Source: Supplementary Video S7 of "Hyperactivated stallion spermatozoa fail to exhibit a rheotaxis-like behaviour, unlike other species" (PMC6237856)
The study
The authors put stallion sperm, fresh or frozen-thawed, in a microfluidic channel with a controlled flow and test how flow velocity, medium viscosity and hyperactivation (induced with procaine) affect their swimming, with human and ram sperm for comparison.

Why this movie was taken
It shows the fresh, non-hyperactivated sample (control, no procaine), for comparison with procaine-treated fresh sperm and with frozen-thawed sperm. Single panel, no fluorescent marker; unlabelled sperm viewed on an inverted microscope (200X is stated for the channel assays). The medium is TALP (0.9 cP) and the flow in this experiment is stated as 20 µm/s; the channel is 800 µm wide and 20 µm deep. The printed arrow gives the flow direction, left to right. The pale band along the bottom is not labelled; it is probably the channel wall. Whether the sperm were pre-loaded is not stated. No clock or scale bar; frame interval not given.

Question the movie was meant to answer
How do fresh, non-hyperactivated stallion sperm orient and move relative to the fluid flow?

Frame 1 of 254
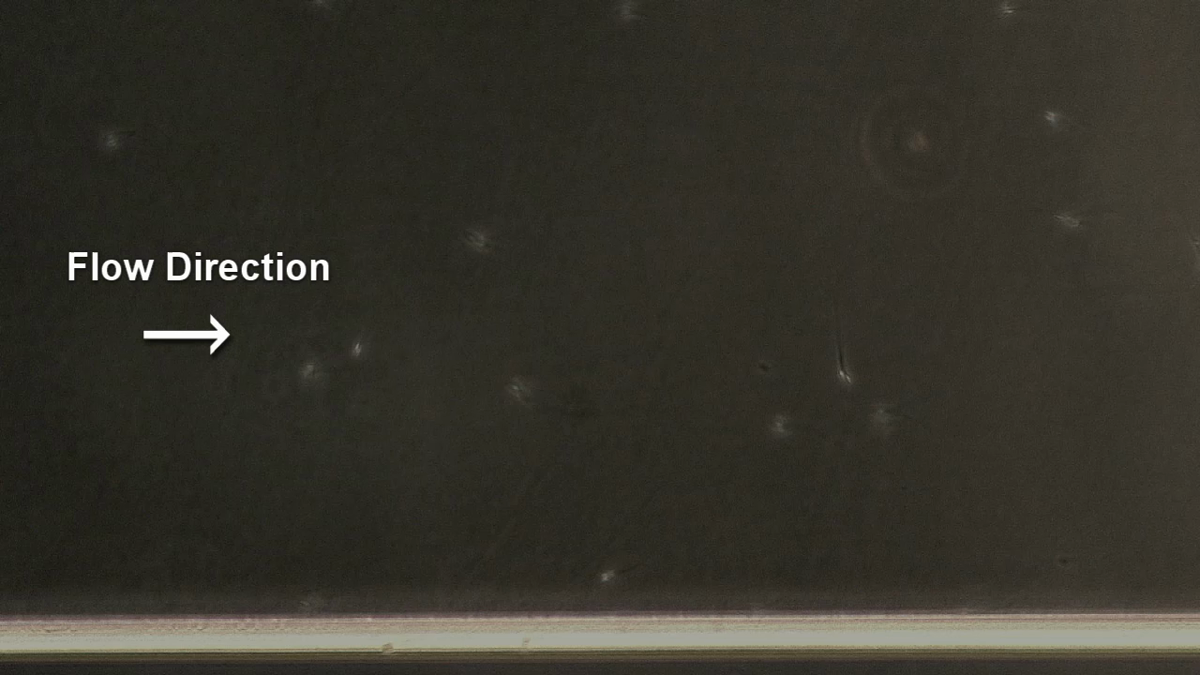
Stallion sperm are swimming cells built around a flattened head carrying the DNA, a mitochondria-packed midpiece and a long flagellum, in which dynein motors slide microtubule doublets to send bending waves toward the tip. Without procaine, these fresh cells should beat with fairly low, near-symmetric bends that drive progressive swimming. In other mammalian sperm, a cell swimming close to a surface meets shear: its head is held in slow fluid near the surface while the tail, reaching into faster fluid, is swept downstream, so the cell turns to face upstream. This rheotaxis may help guide sperm against fluid moving down the female tract. The experiment asks whether unstimulated stallion sperm turn this way in a 20 µm/s flow, and whether they then advance or are carried away.

At the start, about a dozen sperm lie well apart, so collisions should matter little. Most show only a bright head, their thin flagella barely resolved. One cell in the downstream half shows its tail standing nearly perpendicular to the flow, its head toward the probable side wall, so it at least is not aligned upstream. Another, ringed by diffraction, probably lies at a different depth. A single frame cannot separate swimming from drifting or stuck cells.

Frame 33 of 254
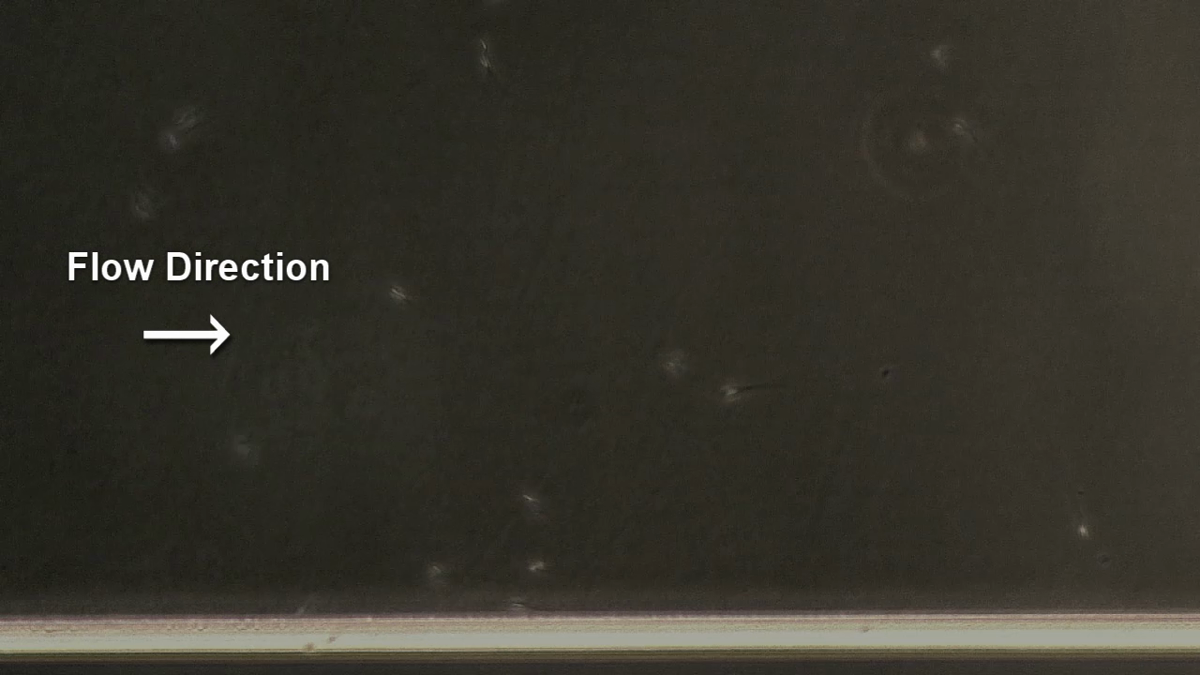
Most of these sperm now prove to be self-propelled and advancing against the flow, so their flagella generate enough thrust to overcome the local current. Several mid-field cells gain ground upstream, one with its tail trailing downstream, and those following the probable side wall advance fastest. A dark speck, probably passive debris, drifts downstream meanwhile, showing that fluid is really moving; mid-field upstream swimmers cover about the same distance in the opposite direction. A second particle nearer the side wall drifts only about a third as fast, so local flow differs, probably with depth.

Alignment is incomplete: some cells mainly cross the stream, and the cell first seen side-on to the flow travels downstream, obliquely toward the wall, roughly twice as far as the upstream swimmers, as expected when current adds to propulsion. One upstream-half sperm faces upstream with its tail trailing from the start, yet slips downstream at about half the speck's pace, so its thrust falls short. Shear-driven turning near the floor or ceiling probably explains the upstream majority; depth is unresolved. The ringed object has not moved, so it may be stuck material rather than a swimming sperm.

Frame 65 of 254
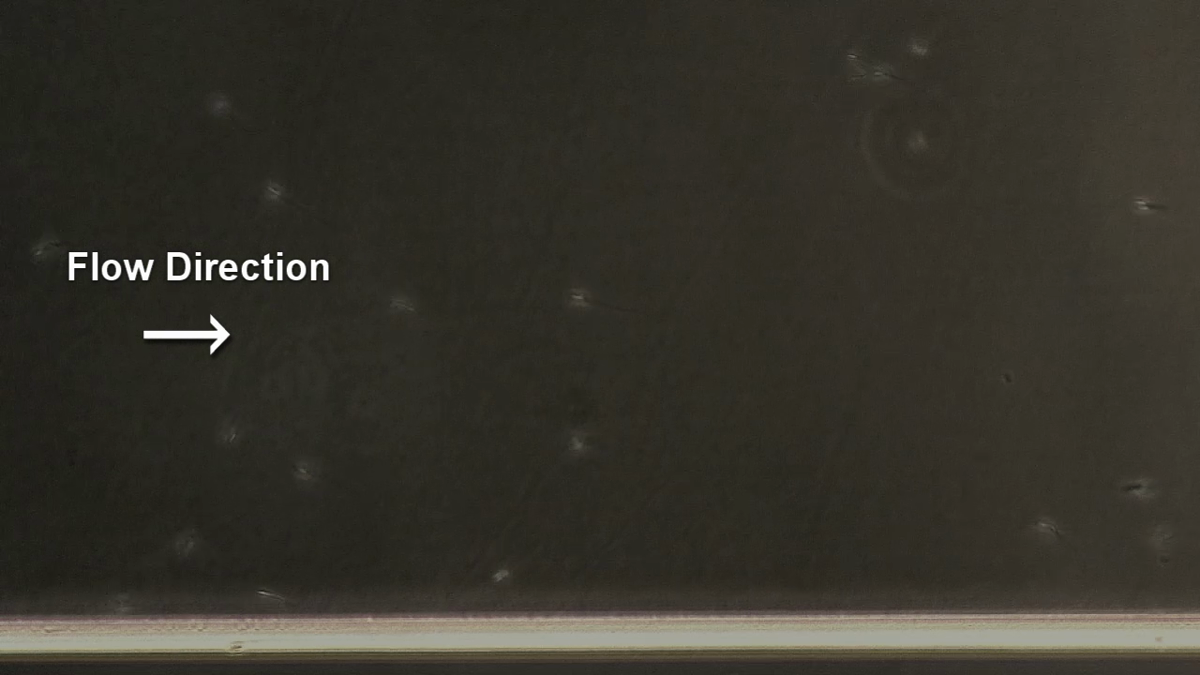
Most of these sperm still outswim the current, and one turns to face it in open fluid. In the upstream half, well away from the side wall, a cell heads downstream and wallward with its tail trailing upstream. Within about 20 frames its tail swings round to trail outward and downstream, and its downstream travel gives way to wallward motion with slight upstream gain. Shear at the floor or ceiling probably turned it, as it turns human and bull sperm after flow reversal [PMC4031982]; an asymmetric beat could do so too.

The other downstream swimmer reaches the wall edge just as another sperm arrives along it from downstream. They overlap, and the newcomer carries on upstream and outward. The first enters the pale band head-first, its tail standing outward, and stops at the band's far side, where its body leans over until the tail points downstream. The band is therefore probably fluid, with the true wall at its far edge.

The two central cells advance upstream but diverge, one veering wallward and one away. The weak upstream-facing cell keeps slipping downstream, at under half the speck's pace. The ringed object remains fixed, supporting stuck material.

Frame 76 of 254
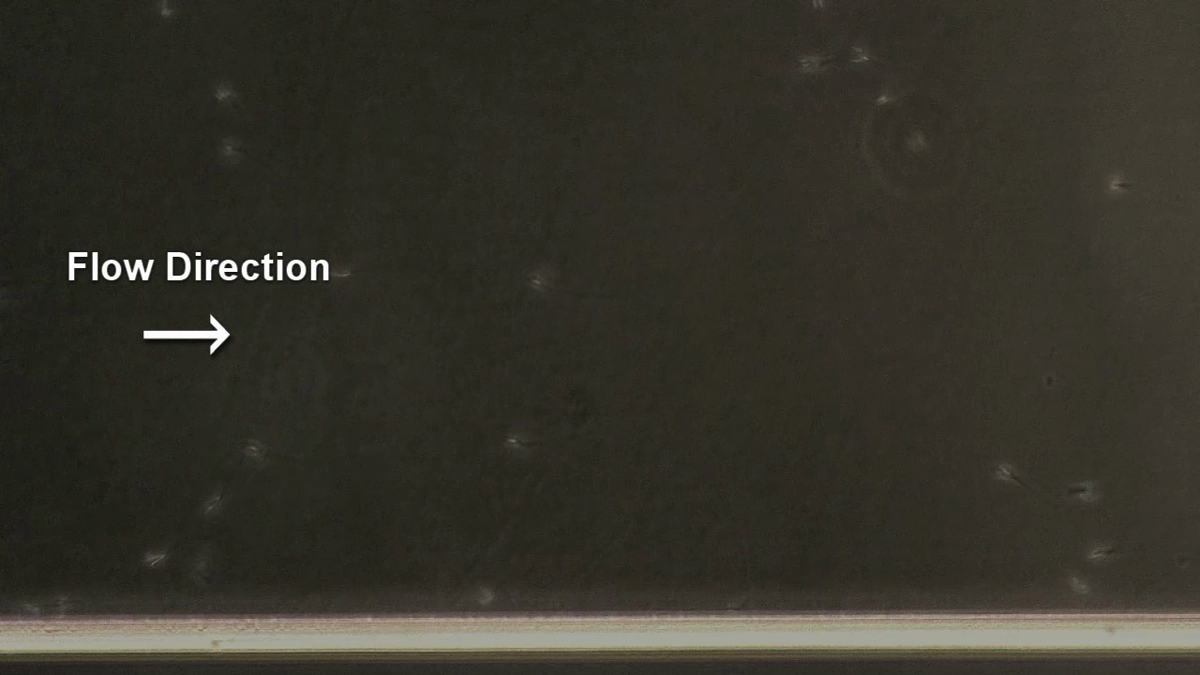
The sperm keep their upstream bias, and the side wall does not hold all of them: one cell near it advances upstream while peeling away, and another does the same farther downstream. Others approach it, one slowly, and at least one stays alongside. The sperm that tipped over inside the pale band now swims upstream there, its tail trailing downstream, at slightly more than the speck's pace. Contact with the true wall has thus ended with that cell facing the current, probably because its head was stopped while its tail was swept downstream.

Several swimmers gain slightly more ground upstream than the speck drifts downstream. If the speck moves with the local fluid, their propulsion could be roughly twice that flow, or less if they swim in slower fluid near a surface.

Headings still scatter: one cell mainly crosses toward the wall, passing a neighbour that heads upstream, and two nearly overlapping sperm separate without stopping, so they were not bound together. The weak upstream-half cell now nearly holds station, its tail still trailing. Its head flashes repeatedly, suggesting rolling, and its thrust probably just balances the current for the moment.

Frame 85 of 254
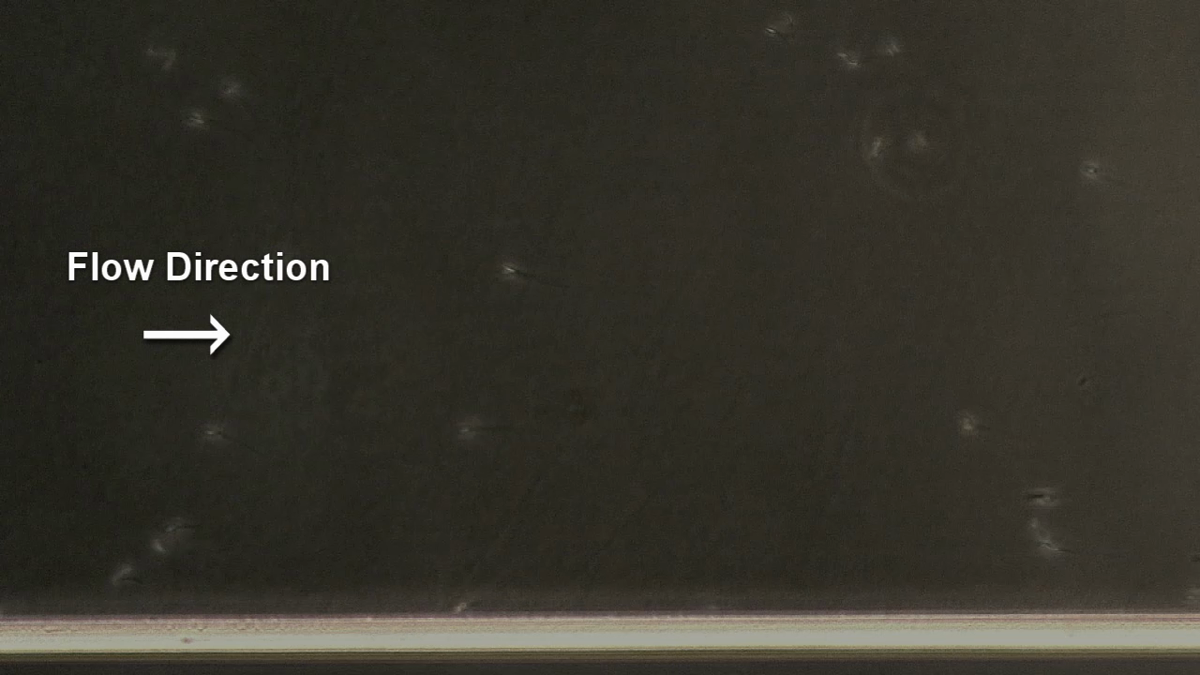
Propulsion and current add together most clearly in one swimmer far from the visible wall: it heads downstream and obliquely toward the wall, crosses a nearly stationary neighbour, and travels downstream about twice as far as the speck. Downstream-facing sperm therefore persist. If shear near a surface does the turning, this cell may be deeper in the fluid or not yet have turned.

Most others still gain ground upstream, by roughly as much as the speck drifts down. The two central cells advance with tails trailing, the posture rheotaxis predicts, though some sperm travel mainly crosswise. One passes the ringed object without being caught.

Near the wall, two pairs converge, one in each half of the field, as some cells leave the wall and others approach it. Each pair almost overlaps, but nothing shows that they have bound. Another cell reaches the wall while still advancing upstream. The weak upstream-half cell resumes its slow slip downstream, at about a quarter of the speck's pace, while its neighbour swims away upstream. It faces the current but is not held in place, so weak thrust explains it better than tethering.

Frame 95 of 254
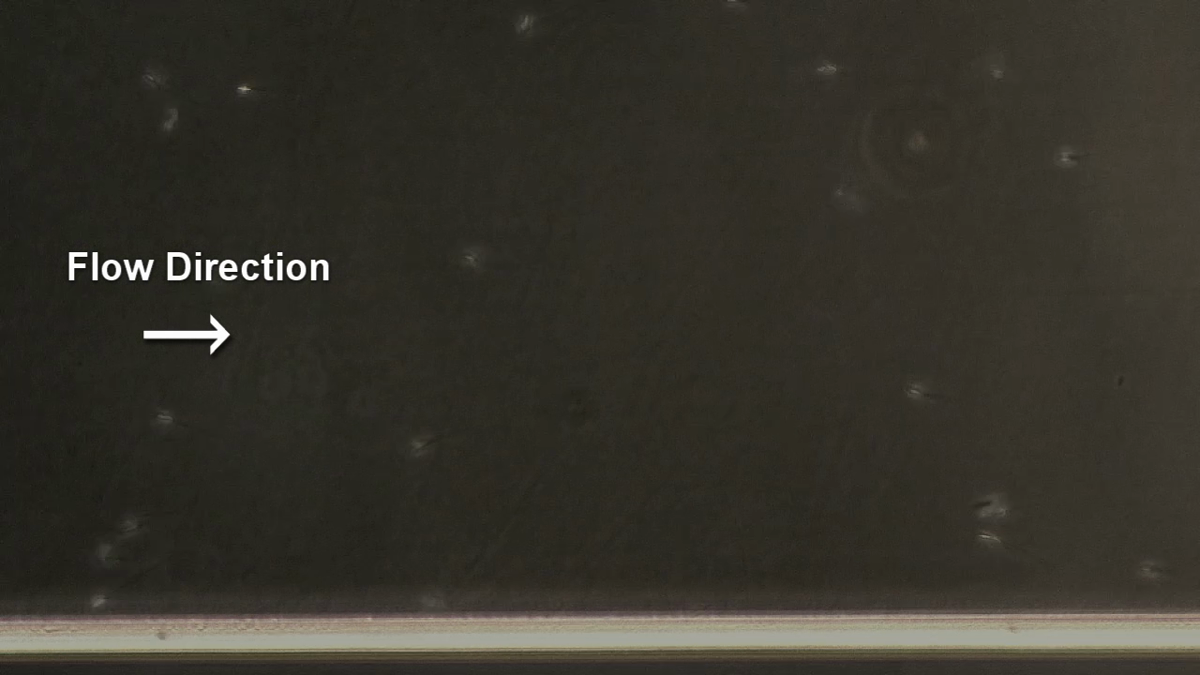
Thrust from the flagella still outweighs the current for most sperm, and the two travel directions give consistent estimates of that thrust. Several upstream swimmers gain about one and a half times the distance the speck drifts, while one cell far from the visible wall keeps heading downstream and covers about three times that distance. If the speck tracks local fluid, both imply a swimming speed of roughly two to two and a half times the flow, so the downstream cell is probably similarly powered and simply not turned by shear.

Encounters remain brief. In the upstream half, one sperm moving crosswise toward the wall meets another going upstream; they overlap, then apparently carry on past each other. One earlier converging pair near the wall also separates, arguing against binding; in the other group, overlapping cells still advance together.

The wall again receives one swimmer and loses another, both gaining ground upstream. The weak upstream-half cell keeps facing the current and keeps slipping, at roughly a quarter of the speck's pace, as expected if its thrust nearly but not quite cancels the flow.

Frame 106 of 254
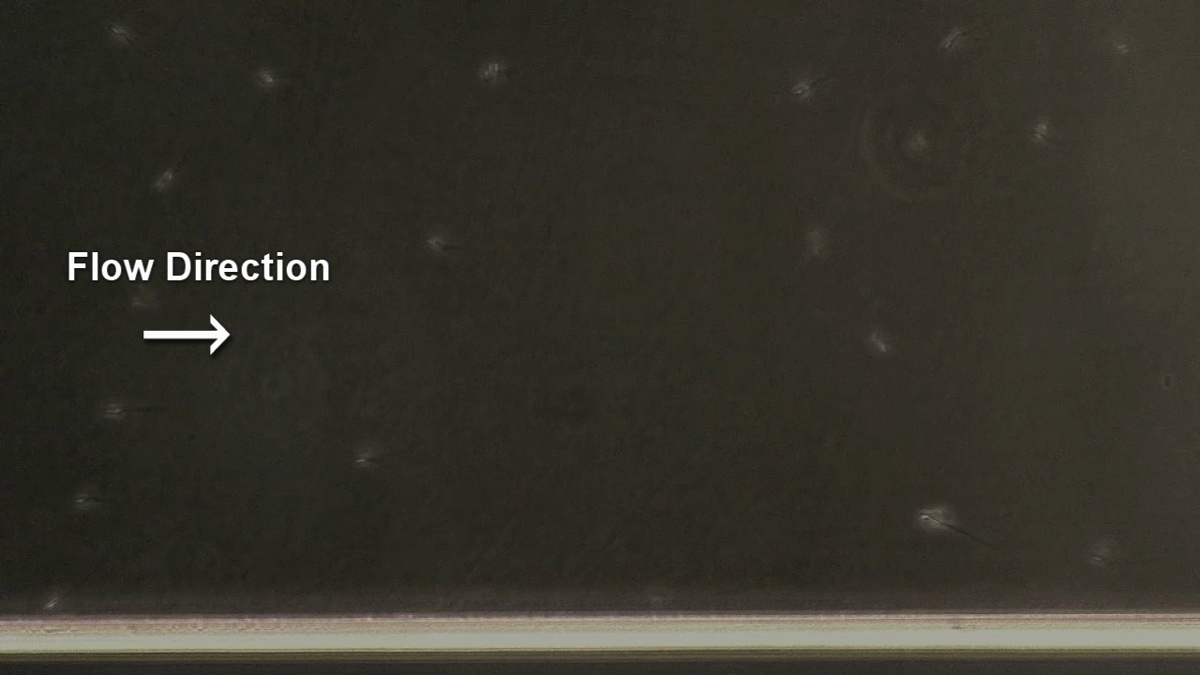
These sperm still make most of their progress upstream, but many hold oblique headings rather than turning fully into the flow. Mid-field cells far from the visible wall keep travelling wallward with some upstream gain; brief upstream kinks in their paths look like head yaw during the beat, too short to count as a turn. An upstream-half sperm swims almost straight across the current, and another far from the wall travels downstream at nearly three times the speck's pace. Shear plus a helical beat can hold human sperm on such diagonal upstream courses, less so bull sperm [PMC4031982]; whether stallion sperm do this here is a guess.

The best-aligned swimmers, some with tails trailing downstream, gain about as much ground as the speck loses, implying propulsion near twice the flow, slightly below the last estimate if the speck tracks local fluid.

The group near the wall separates slightly, then overlaps again while moving upstream. Shared heading or different depths could explain this, as could loose adhesion. The weak sperm slips downstream faster than before, at about half the speck's pace, further favouring weak swimming over firm tethering.

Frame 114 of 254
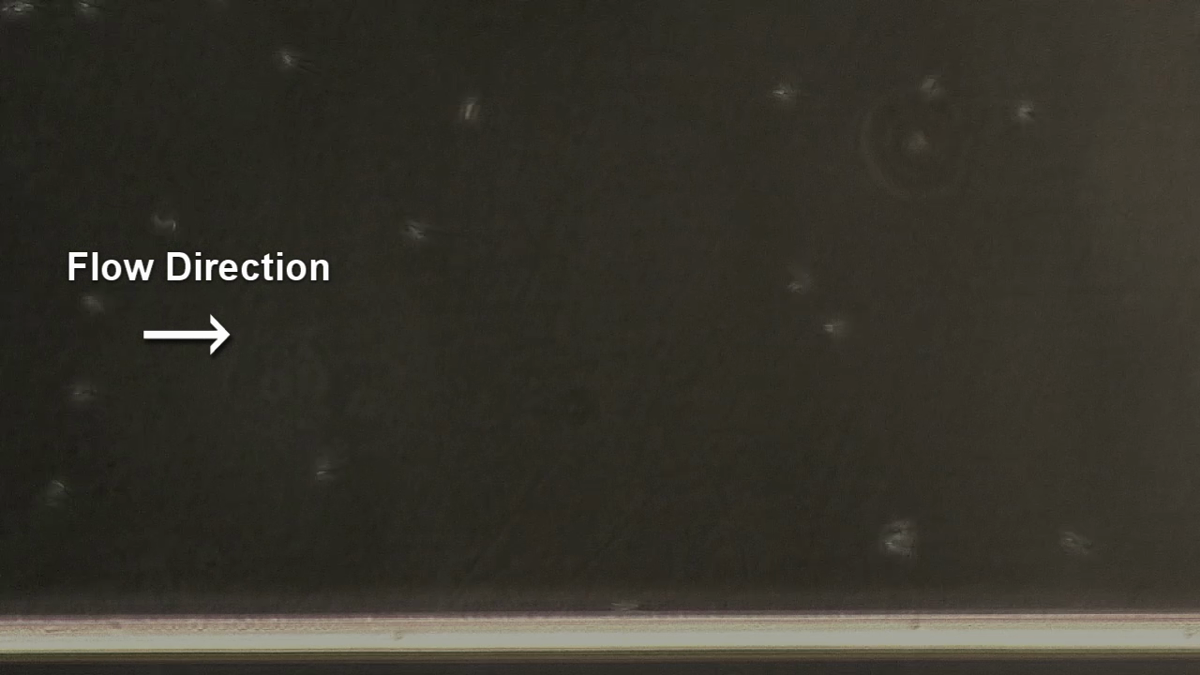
These sperm combine thrust with passive drift, so a crosswise track need not mean a crosswise heading. Several far from the visible wall travel mainly toward it with little or no upstream gain. Taking the speck as the local fluid, each must be pushing partly upstream just to avoid being carried down. Their inferred swimming speed is again about twice the flow, matching the well-aligned cells, so heading rather than motor strength probably explains most of the spread in progress.

Upstream travel still dominates, with the best swimmers gaining up to nearly twice the speck's drift. One cell follows the wall upstream and out of view, while the downstream-facing swimmer leaves at the opposite end.

The flickering sperm slips downstream but also moves away from the wall, which flow along the channel would not produce. It is therefore probably weakly swimming, not tethered. The overlapping group advances together without a lasting split, so loose adhesion remains plausible alongside shared heading.

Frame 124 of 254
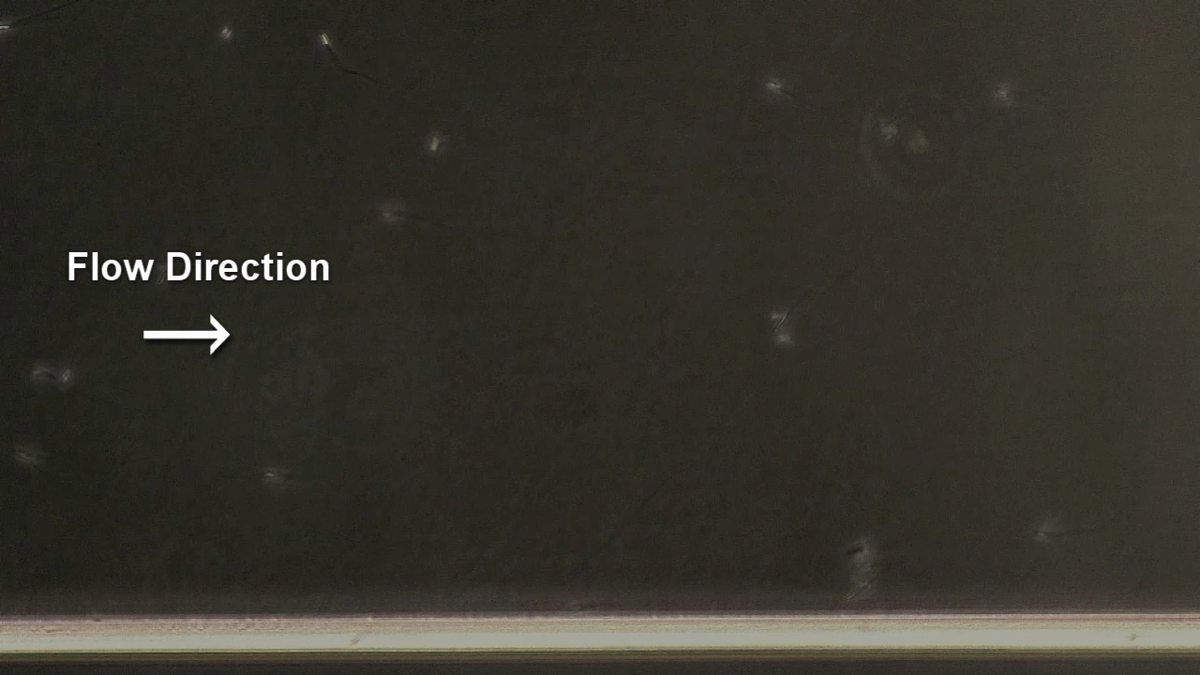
Facing upstream is not enough to make headway; a sperm must also push hard enough. The weak swimmer still points its head upstream and away from the side wall, with its flagellum trailing clearly downstream, yet it is carried downstream and away from the wall, now about as fast as the speck earlier drifted. Since any upstream thrust should slow it, either its thrust has faded or it has entered faster fluid. Flow can therefore orient, or at least maintain the orientation of, a cell it then carries backward; the cause of the weak thrust is unknown.

Most others still advance upstream, including one along the wall, while several drift obliquely toward it and a newcomer crosses with almost no upstream gain. Two pairs converge, one in midstream and one near the upstream end, on differing courses, which favours chance crossing over attraction.

The group near the wall stretches toward it while advancing more slowly than the fastest lone cells. Its members' headings may differ, with overlap or loose adhesion keeping them close.

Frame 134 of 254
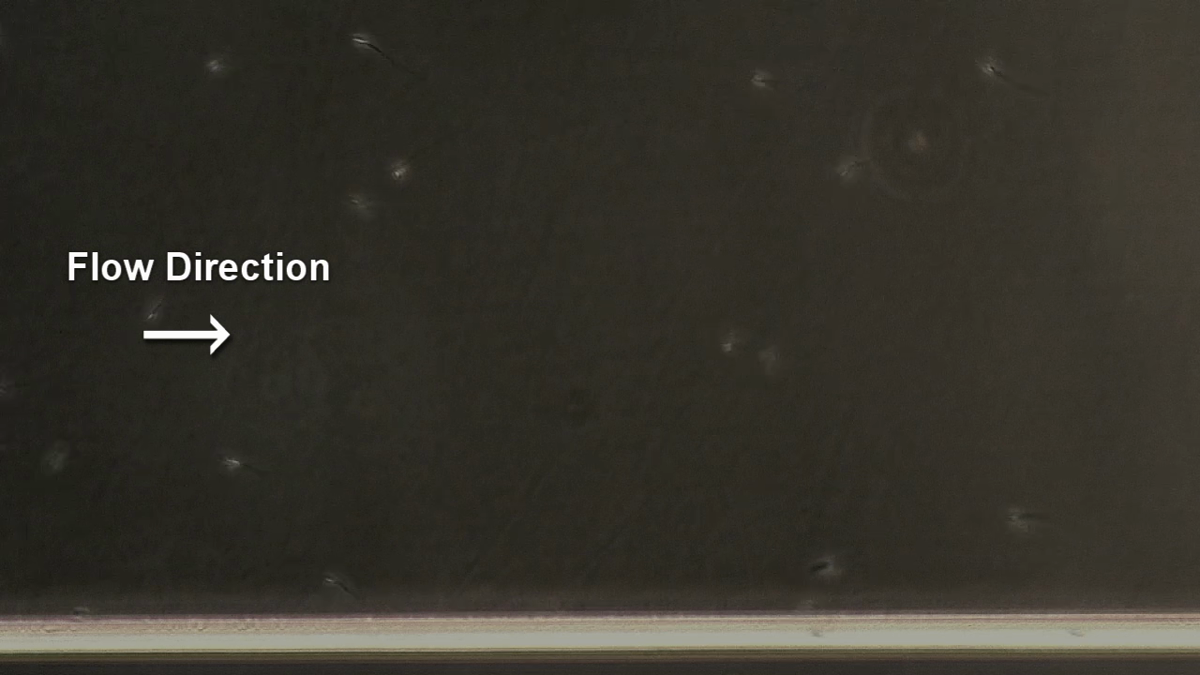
Brief overlaps between these sperm resolve as their separate headings carry them apart. In midstream, two cells merge, then swap sides: one runs upstream while the other, its tail angled away from the wall, moves mainly toward it. The pair at the upstream end also splits, one cell leaving upstream and its partner cutting across the current. Both outcomes support chance crossing. The group near the wall comes apart too, one member continuing into the wall edge, which weakens the loose-adhesion reading.

The side wall probably guides some cells upstream without trapping them all. Small dark bodies, probably sperm, progress upstream within the pale band, further evidence that it is fluid at the channel's edge, and another cell emerges from it into the open channel.

The weak swimmer keeps its head upstream and tail trailing yet is carried downstream as fast as before, about as far as many neighbours advance. Its orientation therefore holds even as its thrust falls short, consistent with shear aligning the cell body without producing progress.

